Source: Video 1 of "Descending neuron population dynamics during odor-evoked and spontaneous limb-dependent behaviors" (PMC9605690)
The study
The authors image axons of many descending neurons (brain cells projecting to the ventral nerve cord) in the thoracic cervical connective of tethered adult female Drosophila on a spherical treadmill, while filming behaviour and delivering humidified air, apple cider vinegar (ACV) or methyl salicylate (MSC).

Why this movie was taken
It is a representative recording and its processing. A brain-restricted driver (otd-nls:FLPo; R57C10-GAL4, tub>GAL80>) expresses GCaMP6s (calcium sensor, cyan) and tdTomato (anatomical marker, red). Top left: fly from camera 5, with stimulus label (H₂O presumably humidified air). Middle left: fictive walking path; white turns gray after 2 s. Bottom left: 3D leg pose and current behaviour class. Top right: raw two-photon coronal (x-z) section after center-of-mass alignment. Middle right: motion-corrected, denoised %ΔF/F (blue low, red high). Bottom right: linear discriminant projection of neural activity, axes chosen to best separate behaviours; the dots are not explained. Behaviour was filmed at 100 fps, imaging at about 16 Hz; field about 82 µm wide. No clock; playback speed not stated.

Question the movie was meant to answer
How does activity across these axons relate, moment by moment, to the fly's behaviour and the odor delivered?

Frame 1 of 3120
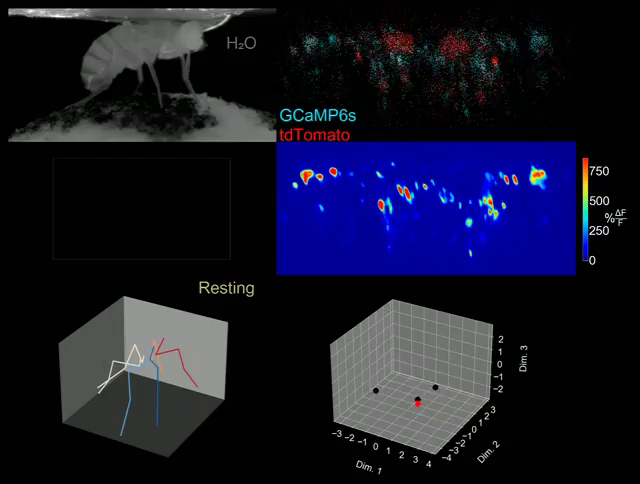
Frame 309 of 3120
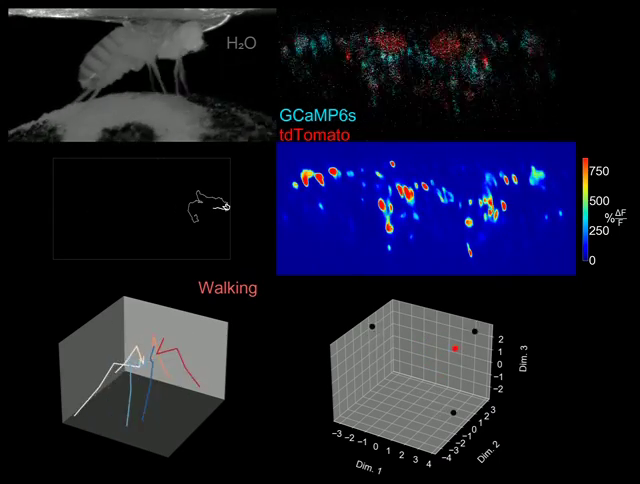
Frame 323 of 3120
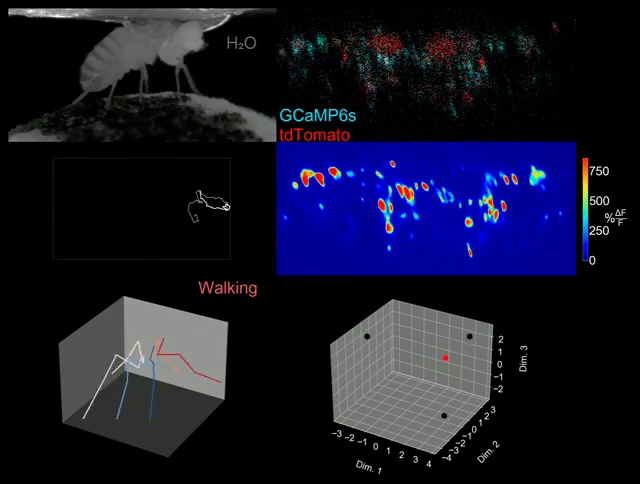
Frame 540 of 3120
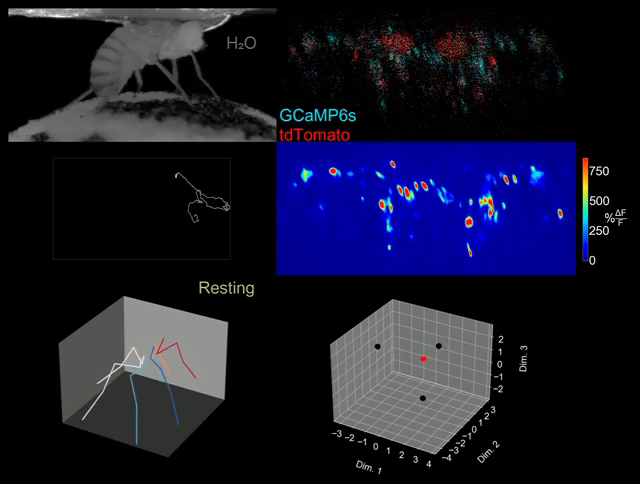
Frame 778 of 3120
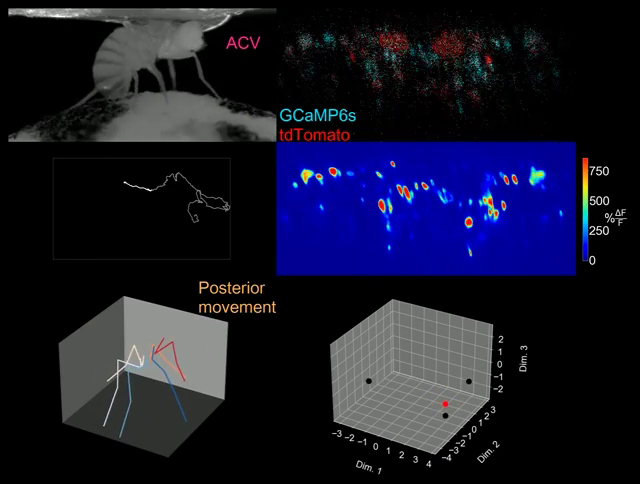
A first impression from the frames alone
Unmatched axon is active in stillness and foreleg rubbing but suppressed by walking and head grooming. Frames: it is bright in 535-540, 1781-2048, 2315-2404, 2671-2682 and 3116, and remains bright in foreleg rubbing (2226-2290). It is weak or absent in sustained walks (357, 2849, 3027) and in head grooming (1692, 2493). It is therefore not simply a rest neuron: it tolerates raised, rubbing forelegs but not locomotion or head contact. No mirror axon on the left does this. Inference: it might report or promote a stable stance or body stillness, or be inhibited by movement circuits. The missing partner may be outside the imaged field, unlabelled, or below detection.

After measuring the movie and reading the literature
Right-edge nerve fibre active when fly rests
In one fly, a single nerve fibre at the right edge of the neck connective brightens during rest and fades during walking, and the source paper already maps a rest-encoding descending neuron there; the claims about grooming and leg rubbing are weaker.

Three measurements speak against the first reader's wording, so they come first. In the averaged head-grooming movie of what is very probably the same fly, this spot rises slightly instead of falling. Only 2 of 9 foreleg-rubbing bouts raise its signal, and 4 lower it. And the red marker at the site does follow the green signal (r=0.86), which the reader named as a possible refutation.

What survives is simple. In this one recording the axon brightens in rest and fades in walking: 13 of 20 rest bouts rise and 1 falls; 9 of 12 walking bouts fall and 1 rises. A rest label smoothed by slow calcium decay explains R2=0.76 of its trace, while time-shifted labels reach at most 0.10. Head grooming lowers it in 5 of 8 bouts within Video 1, with none raising it, but the averaged movie disagrees.

Is it an artefact? Red changes 2.1-fold where green changes 5.6-fold, and all 11 dim sites measured show red following green whatever their behaviour preference, this one with the lowest slope. The blob stays in place across behaviours. Bleed-through or colour compression is my inference; a small axial contribution is not excluded.

Rubbing is a weak claim. Bouts that come from grooming are dim, bouts that come from rest are brighter, and the rub term adds only 0.041 to R2, just above its 99% null of 0.034. Carry-over of a slow calcium signal explains most of this.

The missing partner is real inside the field: no lateral left site shares the trace, and the nearest mirror spot is walk-active. Whether a partner lies outside the field, is unlabelled or differs in activity is untested, as are a stance role and inhibition by movement.

The axon lights up after rest onset in Fly 1's average, from 0.7 to 22 %dF/F, and does not rise after walking onset, so 2 of 3 event-averaged movies fit. Weaker right-lateral resting signals exist in other flies, on separate scales and of unknown identity.

The paper has the core of this. It reports rest-encoding descending neurons at "the lateral extremities of the connective (Figure 2e, olive circles)" and offers the same posture and suppression ideas. Fig. 2e plots one large olive circle at the right edge and none at the left. My landmark match is loose, 3% in x and 6% in y, but it is the isolated right-edge rest spot in both. Nearest other work opened: rest-encoding ascending neurons and brake neurons active in leg rubbing. Little is left as new.

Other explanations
(1) Genuine tolerance of foreleg rubbing (about 15%). For: rub gain 0.041 above the 99% null; bouts 1513-1537 and 2287-2299 rise. Against: 4 of 9 fall, the 4 tied to grooming are dim, and the classifier itself confuses rubbing and head grooming in 6.5-7.5% of frames (Fig. 1-supp 1g); the paper finds no DN best explained by rubbing but warns of low power. 
(2) Axial motion or registration (about 7%). For: red follows green, the reader's own refutation test. Against: all 11 dim sites measured show red following green (r 0.61-0.95) whatever their behaviour preference, and this spot has the lowest slope (0.12); green changes far more than red; blob does not move. Bleed-through or colour compression is inferred, and not separated from small axial motion. 
(3) Silent in any movement rather than in walking and grooming specifically (about 40% as a refinement). For: posterior movement mean is lowest, 85. Against: Fly 1's average after head-groom onset is slightly up, and 3 of 5 posterior bouts began near zero. 
(4) Calcium decay alone explains low grooming values. Against: 392 to 0 within the groom 1603-1705.

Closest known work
PMC9605690 (source, text passages and figures opened): a rest-encoding axon at the right edge plotted for Fly 1 and the same posture / suppression speculation; leaves as new only the unremarked missing partner and a marginal rubbing effect. 
PMC10076225 (passages opened): rest-encoding ascending neurons (SS27485) projecting to the AVLP; same rest preference, but ascending cells. 
PMC11446846 (passages opened): BRK halting neurons, active in front- and hind-leg rubs and ball-pushing during only a subset of halts; differs, since this axon follows rest generally and BRK was imaged in the nerve cord. 
PMC6135764 (search abstract only): DNp09 in freezing; threat-evoked and not the same test.

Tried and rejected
The first report said the spot was flat in Video 4 and matched Fig. 2e to about 1%; both were wrong and are corrected. Early decoders merged posterior movement with rest; corrected in checks. Whole-panel registration of Fly 1 to Video 1 was weak (0.48, 0.16, 0.25), so landmarks were used. A call-40 maximum of 23.3 in the left fifth of Fly 1's resting panel came from a larger box that reaches the onset dot and label; the tighter box in a check holds no area above 60% of scale. Odor: rest-only means H2O 387, ACV 138 (18 samples), MSC 470 (28); too few and confounded by short rests, no claim. Tests that cannot be run here: separate ball, foreleg and head-motion regression on source data, a wider field, tracing, activation or silencing. Searches 23 and 29 gave no closer case.

